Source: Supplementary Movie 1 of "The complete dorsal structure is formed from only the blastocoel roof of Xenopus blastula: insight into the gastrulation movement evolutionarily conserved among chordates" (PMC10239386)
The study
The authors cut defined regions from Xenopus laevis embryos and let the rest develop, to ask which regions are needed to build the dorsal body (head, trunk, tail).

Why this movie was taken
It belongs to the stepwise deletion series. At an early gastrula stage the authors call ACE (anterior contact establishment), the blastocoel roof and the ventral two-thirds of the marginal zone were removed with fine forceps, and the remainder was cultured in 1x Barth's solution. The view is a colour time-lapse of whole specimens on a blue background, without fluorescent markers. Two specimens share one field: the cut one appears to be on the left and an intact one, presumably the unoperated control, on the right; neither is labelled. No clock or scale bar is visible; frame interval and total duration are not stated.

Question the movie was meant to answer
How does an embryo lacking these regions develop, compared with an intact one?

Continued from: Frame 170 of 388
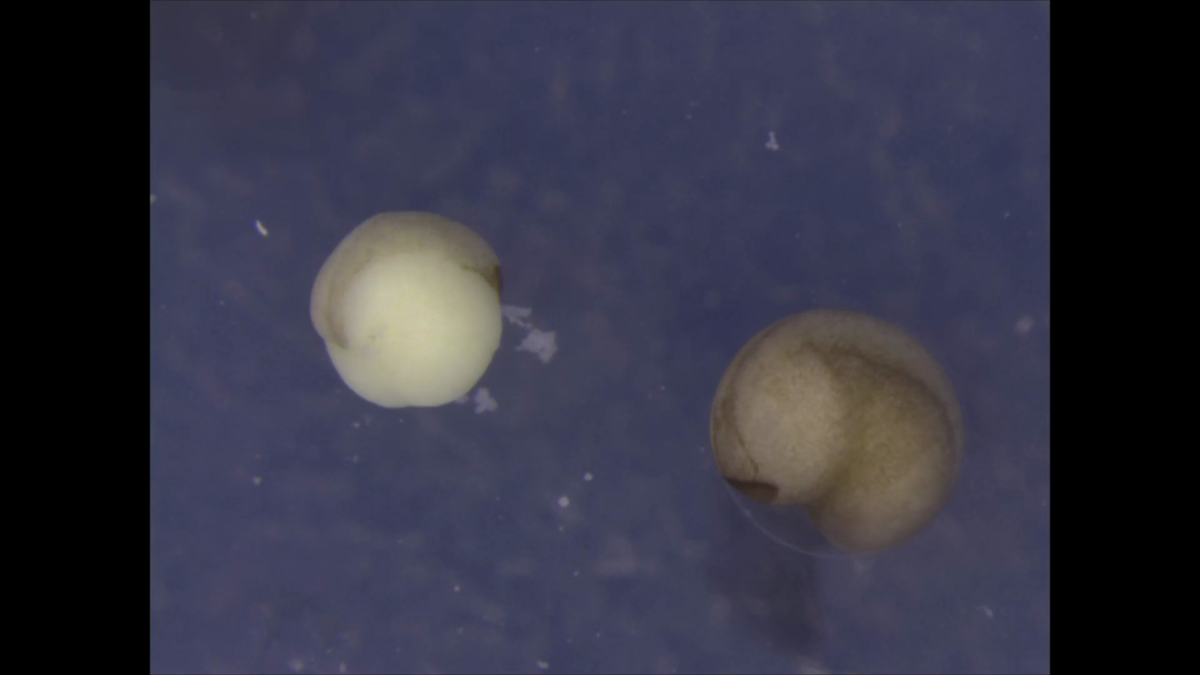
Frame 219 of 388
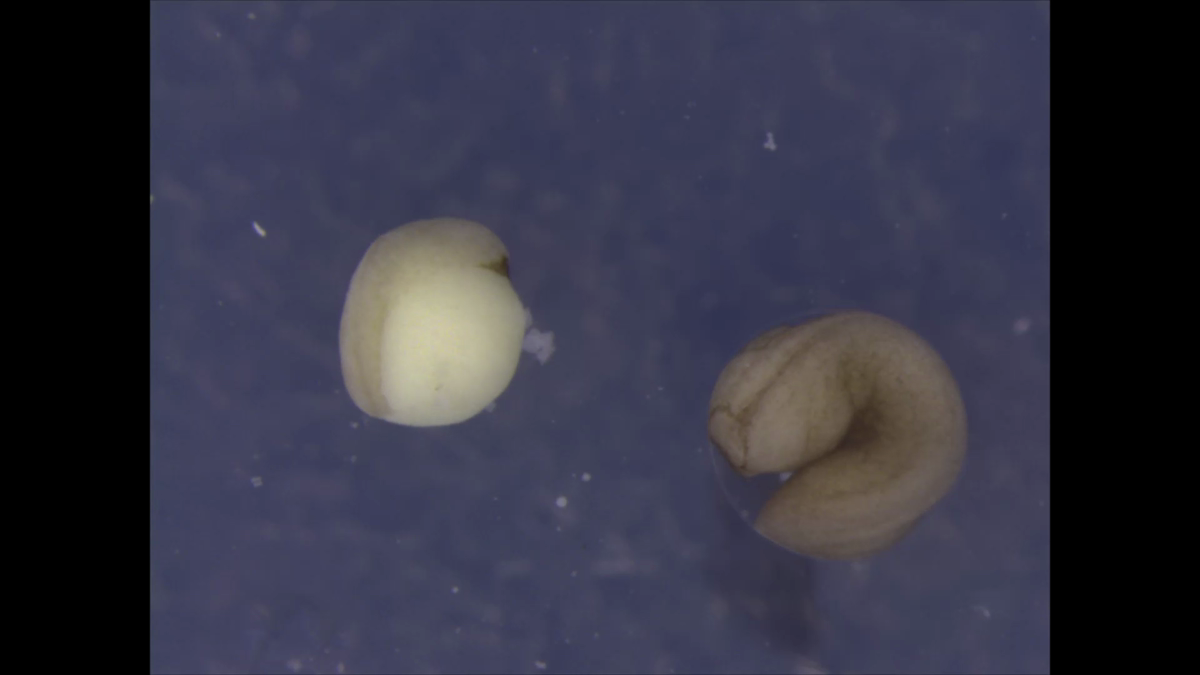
The dorsal remainder is now elongating its axis while still attached to a yolk mass it cannot enclose. Its dorsal strip gradually straightens along one flank, and the tip that formed a step reaches nearly the far end of the endoderm, which stretches from round to oval; most of the gain in length comes after about frame 205. Convergent extension of notochord and somitic mesoderm probably drives this, although continued rolling adds to it. The tip moves away from and past the small endodermal fleck. In normal embryos the tail bud likewise grows out beyond the closed blastopore, so this is compatible with the fleck being its remnant. At the other end, tissue swells into a blunt, head-like lobe overhanging the dark patch. That position favours a cement gland and an anterior identity, but pigment at a folded cut edge remains possible.

The intact embryo elongates much more, curling into a tight C because the envelope confines it. A midline ridge, probably the closed neural tube, comes into view as it turns, while its dark patch largely turns away. Branching dark lines on the head may be hatching gland, and a rounded swelling beside them is possibly an optic vesicle. Its skin encloses the yolk, whereas the remainder's endoderm stays bare.

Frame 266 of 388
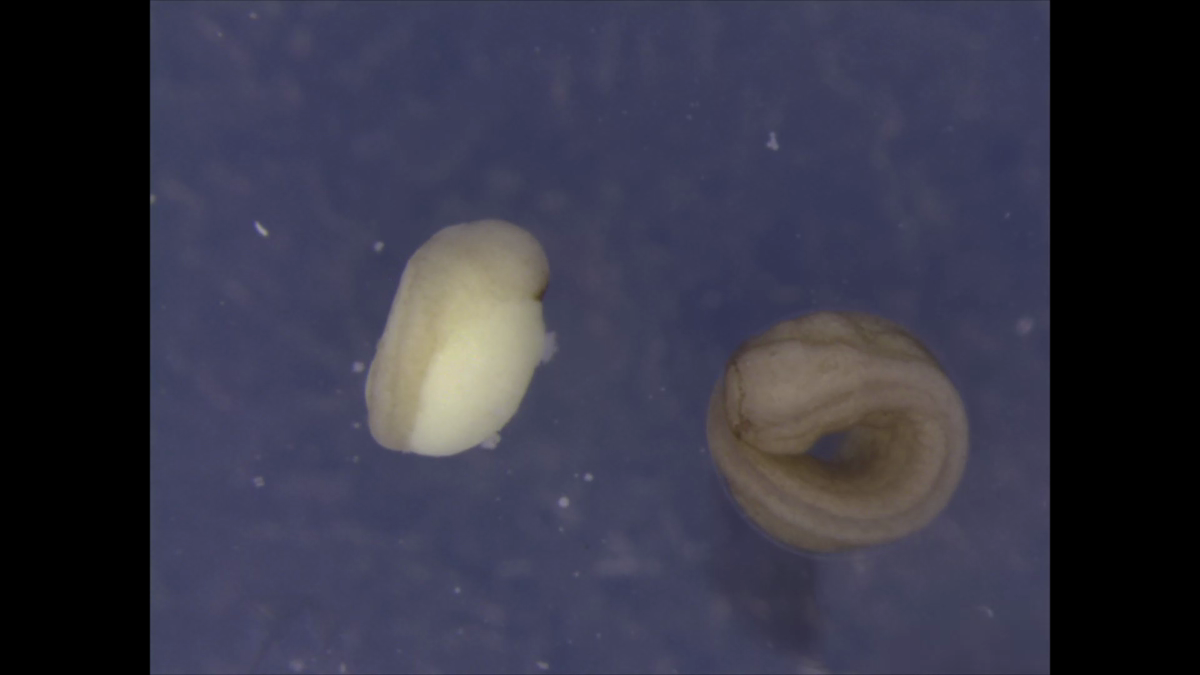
The dorsal remainder keeps extending its axis and now looks more like an embryo with a head and trunk. It lengthens by roughly a sixth and narrows, somewhat faster in the first half of the interval, while its bare endoderm is drawn from a round mass into a long oval. The endodermal fleck moves to the far end, and the pale spot beside it comes to project from the outline as a small ragged tag. If the fleck is the closed blastopore, cells may be loosening there, although this is a guess. Rolling contributes to the shift, but a turn about the long axis would not itself add length. Faint lengthwise bands appear in the widening dorsal strip, possibly the neural tube beside somitic mesoderm, although no somite boundaries are visible. The head-like lobe grows rounder and overhangs the dark patch, still consistent with a cement gland. The back becomes slightly concave near a blunt posterior end, but no tail projects.

The intact embryo's posterior end reaches its head and then slides alongside it, closing the C into a ring within the envelope. Axis extension is therefore continuing in both, but much farther in the intact embryo, and the remainder still cannot enclose its yolk.

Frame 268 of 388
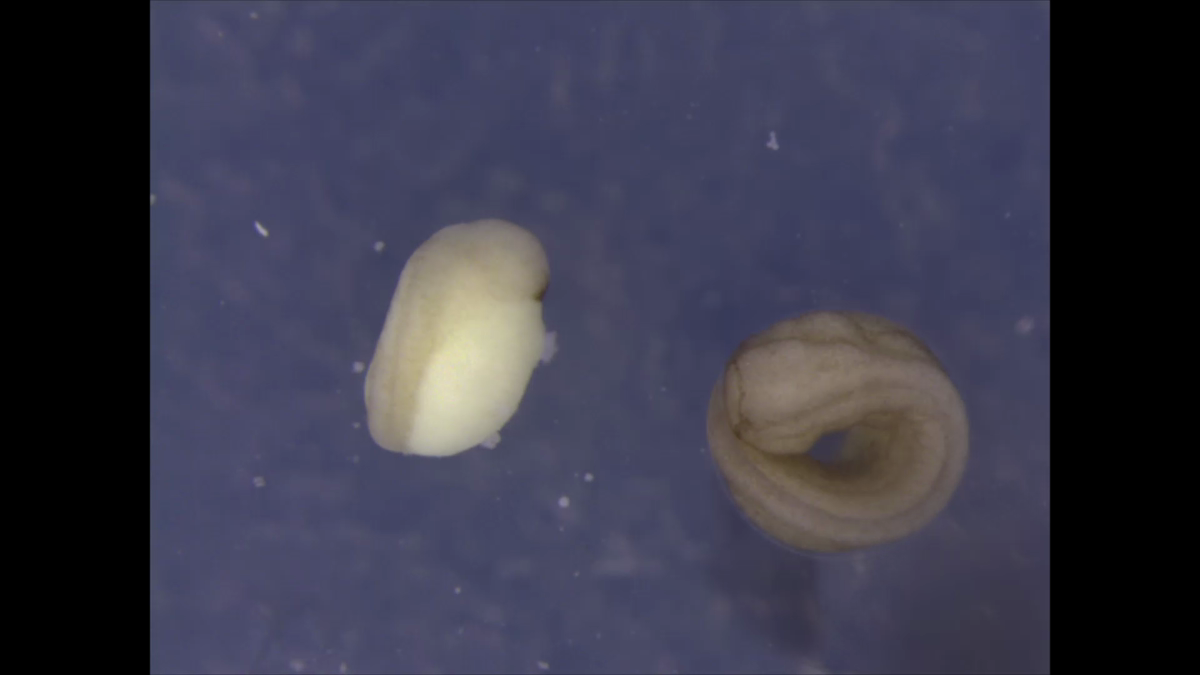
Neither embryo visibly advances over these two frames, so axis extension is slow on this timescale. The dorsal remainder keeps the same length, with its head-like lobe still overhanging the dark patch and its dorsal strip still bordering bare endoderm. It also holds its position and orientation, so the rolling that complicated earlier comparisons has paused for now. Small tags of material remain beside the endoderm, and its exposed margin gains no skin.

The intact embryo stays curled in a ring with its posterior end alongside its head, the gap at the centre of the ring unchanged, and the lengthwise ridges along its trunk in place. Neither a twitch nor a turn inside the envelope is visible, probably because the long body is now wedged tightly there, although brief movements between frames would be missed. The slight overall brightening affects the background too, so it does not reflect a change in pigment.

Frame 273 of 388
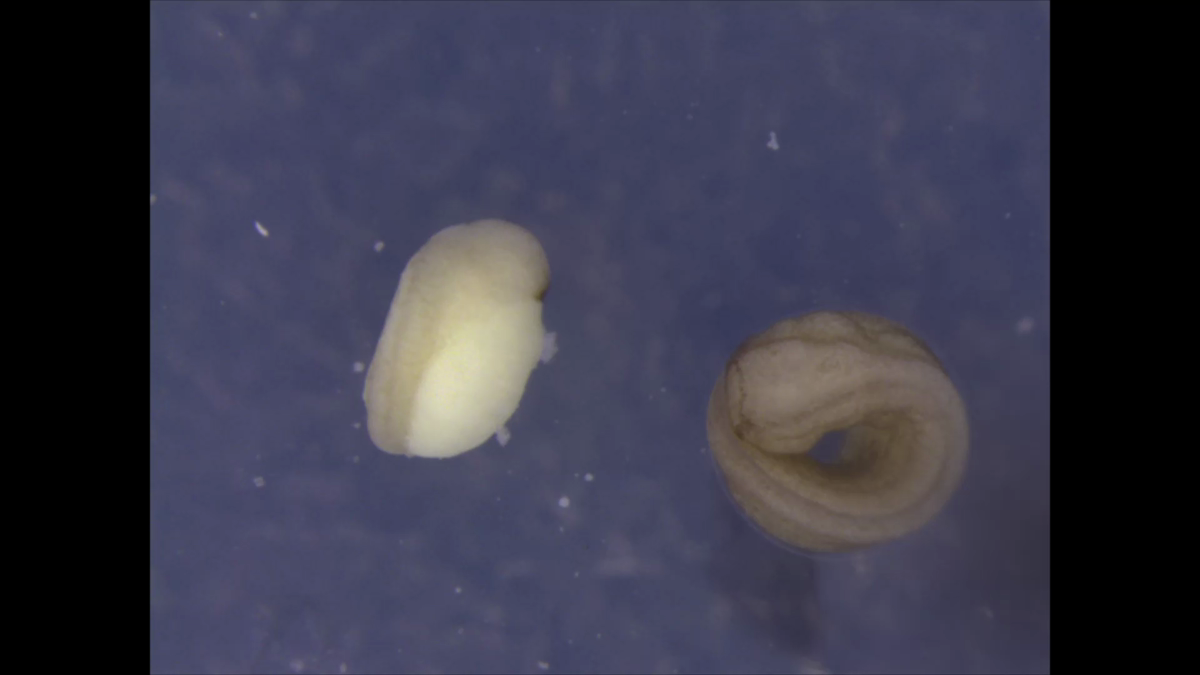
Axis extension makes no resolvable progress in either embryo over these few frames. The dorsal remainder keeps its length, its head-like lobe still overhangs the dark patch, and its long dorsal strip still borders bare endoderm. Its posterior flank gains a slight bump and the notch between strip and endoderm at that end looks a little sharper. A very small roll explains both as well as growth would, so the pause in rolling I noted may not be complete.

The clearest change is that the tag near the posterior endoderm swings outward within a frame or two and then stays there, while the tag nearer the head holds its place. It is probably loose cells or debris on a surface without skin, moved by a slight turn of the explant or by fluid flow, possibly from cilia on the remaining ectoderm, though none can be seen. The intact embryo stays tightly curled, with no twitch or uncurling visible.

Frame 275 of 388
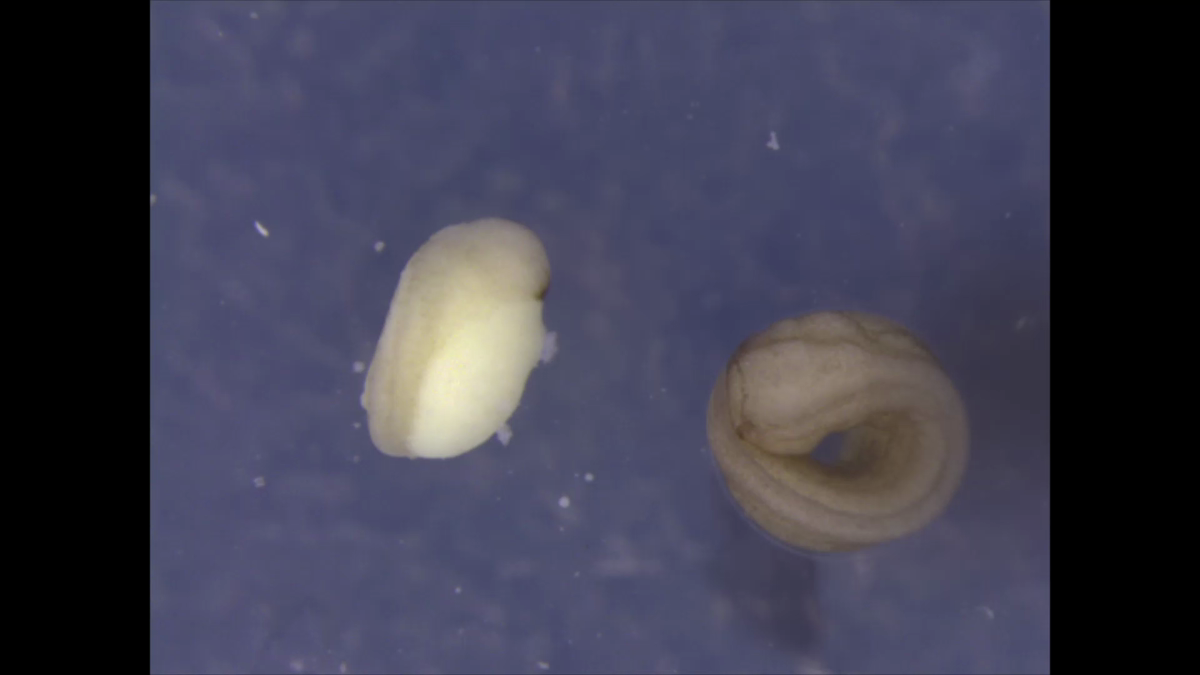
Neither embryo visibly advances over these two frames. The dorsal remainder keeps its length, its head-like lobe still overhangs the dark patch, and its endoderm stays bare. The slight posterior bump and the outward-swung tag also stay where they were, which fits a single small shift that has settled better than steady rolling or a sustained growth step.

The intact embryo remains curled in a ring, with the same central gap and no twitch or slide of its posterior end past the head. The fine dark lines on its head are unchanged. If they mark the hatching gland, its cells, which in *Xenopus* secrete enzymes that weaken the vitelline envelope, have not yet produced a visible effect, because the envelope still fits closely and holds the body bent. A shadow deepens beside this embryo in the background, so its slightly darker flank is not new pigment.

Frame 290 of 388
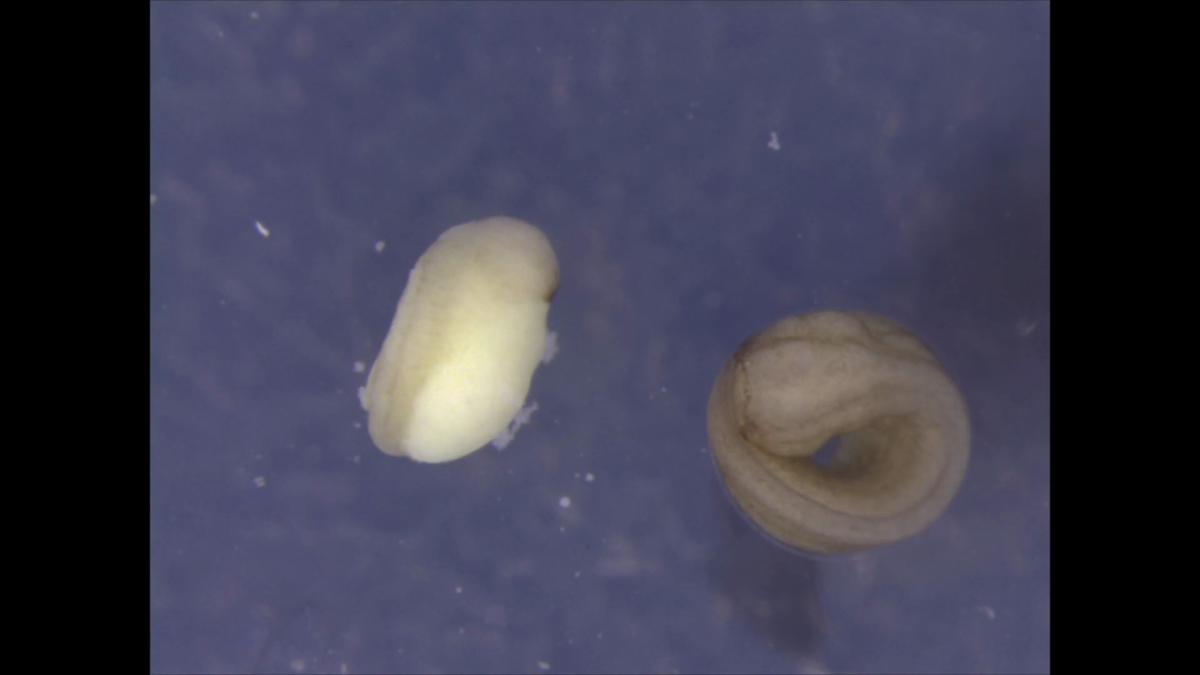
The dorsal remainder continues its slow elongation, which becomes resolvable over this longer interval, and its head-like lobe gradually shifts outward over the endoderm, making the body a few percent longer and more tilted. The posterior end stays nearly in place, so this is not simple drift. Continued extension of axial tissue beneath could push the lobe forward, but the dark patch under it becomes smaller and fainter, which suggests that the explant is also rolling. The patch's identity as a cement gland is no clearer.

The loose tag beside the posterior endoderm grows gradually into a longer, ragged strip as new fragments appear at the endodermal edge next to it, and a second, tiny pale tag enlarges on the opposite, dorsal flank. Cells are probably being shed from endoderm that has no skin, although debris collecting there or a turn exposing more of it could look similar. This adds slow accumulation to the simple outward swing of one tag. The endoderm remains uncovered.

The intact embryo stays tightly curled, with no sign of hatching and no resolvable gain in length, so the envelope still confines it.

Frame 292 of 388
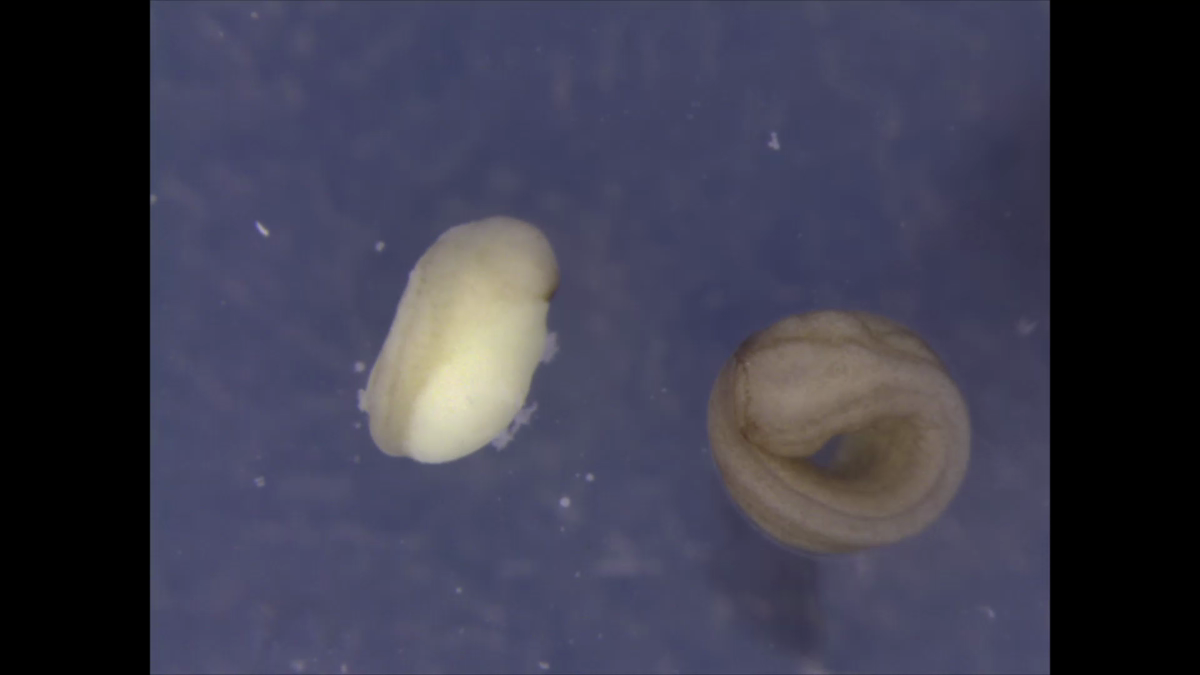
Neither embryo visibly advances over these two frames, so the slow elongation I described in the dorsal remainder adds nothing measurable on this timescale. Its head-like lobe keeps its position over the endoderm, the small remnant of the dark patch stays in the notch beneath it, and the dorsal strip keeps its border with the bare endoderm. The explant has therefore not rolled detectably either. The ragged strip beside the posterior endoderm neither lengthens nor detaches, so if cells are being shed, the loss is gradual rather than a sudden breakdown of the uncovered yolk mass.

The intact embryo remains wedged in its ring, with the same central gap and the fine dark lines on its head unchanged. The envelope still holds it, and no muscle twitch is visible, though one between frames would be missed. Both specimens and the background dim slightly together, so the darker skin is not new pigment.

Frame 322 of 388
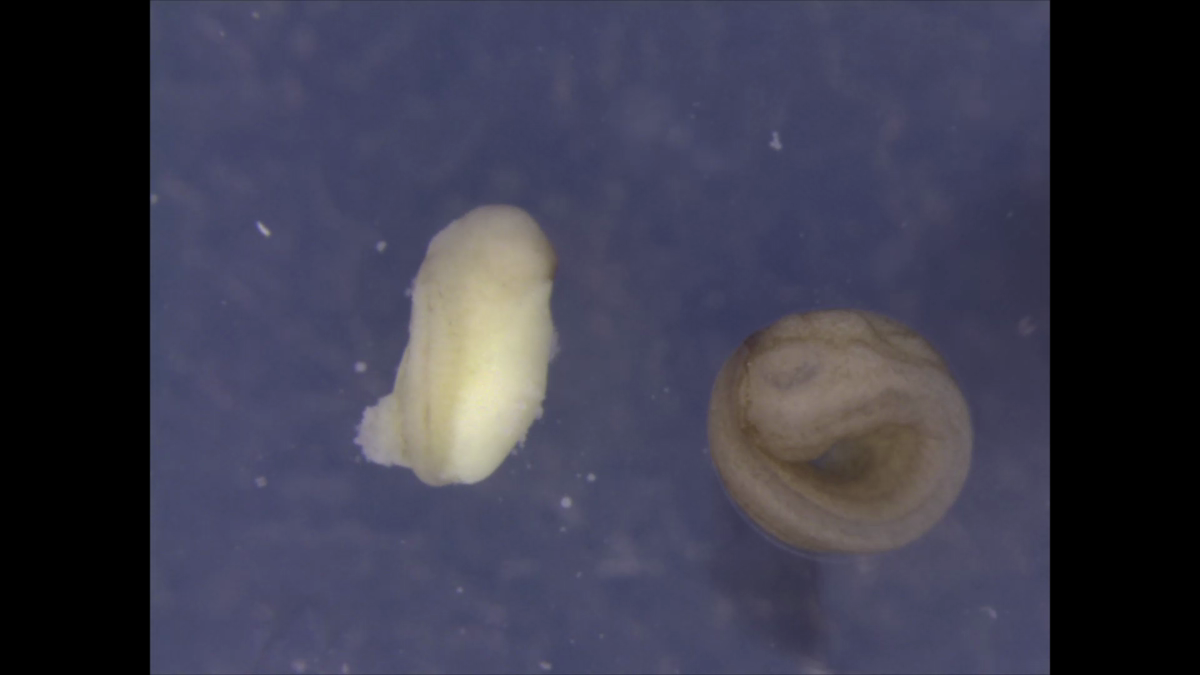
The dorsal remainder lengthens by about a tenth, mostly by pushing its posterior end outward, while it also rolls. This growth is gradual and fits continued axial extension, since rolling about the long axis would not add length. The lengthwise bands of its dorsal strip turn toward us, and both the dark patch under the head-like lobe and the ragged strip by the endoderm turn mostly away.

A pale, ragged mass appears more abruptly behind the posterior dorsal strip, where only a tiny tag showed before, then stays attached. Its granular edge suggests loosened yolky cells escaping through a weak or unhealed margin, although rolling could have exposed material already there. This tempers my earlier view that cell loss was only gradual.

The intact embryo stays curled, but its central gap narrows and a grey oval emerges on its head. Continued growth in the tight envelope could close the gap; the oval might be a forming eye, though a small turn could explain both.

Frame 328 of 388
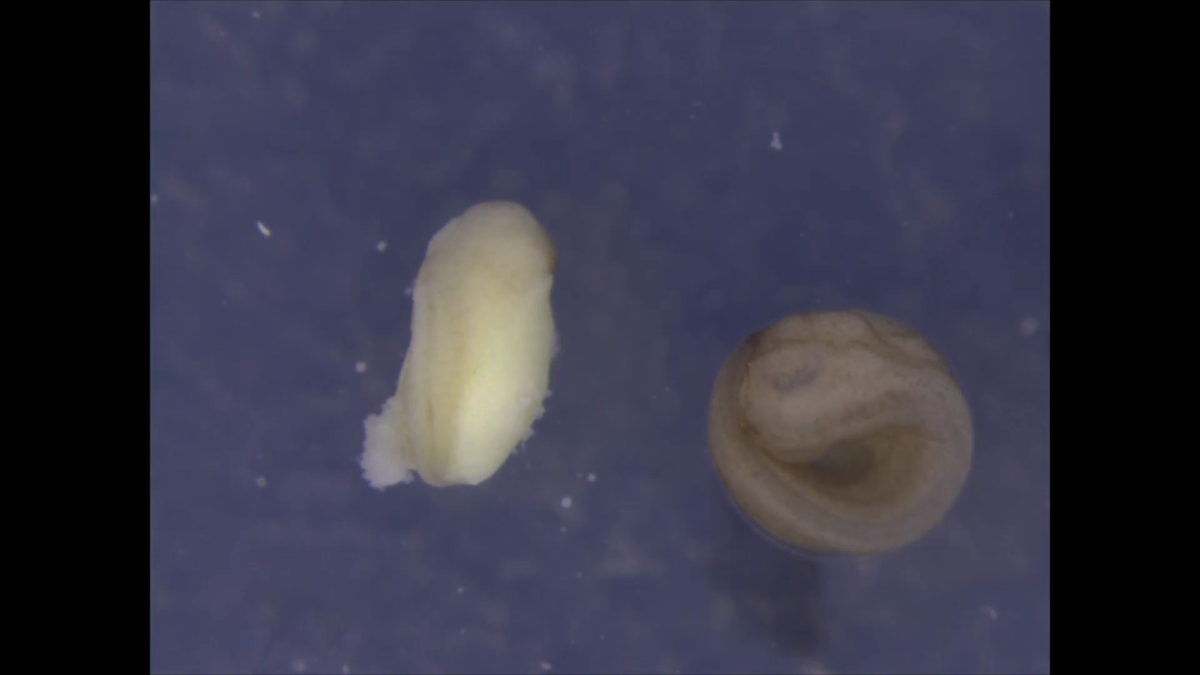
The pale mass beside the dorsal remainder's posterior end is loosening while the body around it barely changes. Over successive frames its fairly smooth posterior edge becomes granular and slumps toward the tail end, and by the end a small cleft separates part of it from the dorsal strip, though its base stays attached. The dark line along the strip holds its position, so rolling explains little of this. This strengthens the reading that cells are losing adhesion at an unhealed margin, perhaps because they are dying or lack an epithelial cover, although their identity as yolky endoderm remains a guess. The axis does not visibly lengthen beyond a marginal shift of the head-like lobe, so the loss does not noticeably distort the axial tissue.

The intact embryo stays curled with its skin unbroken and shows no hatching. The grey oval on its head persists, which fits a stable structure such as a forming eye but does not prove it.

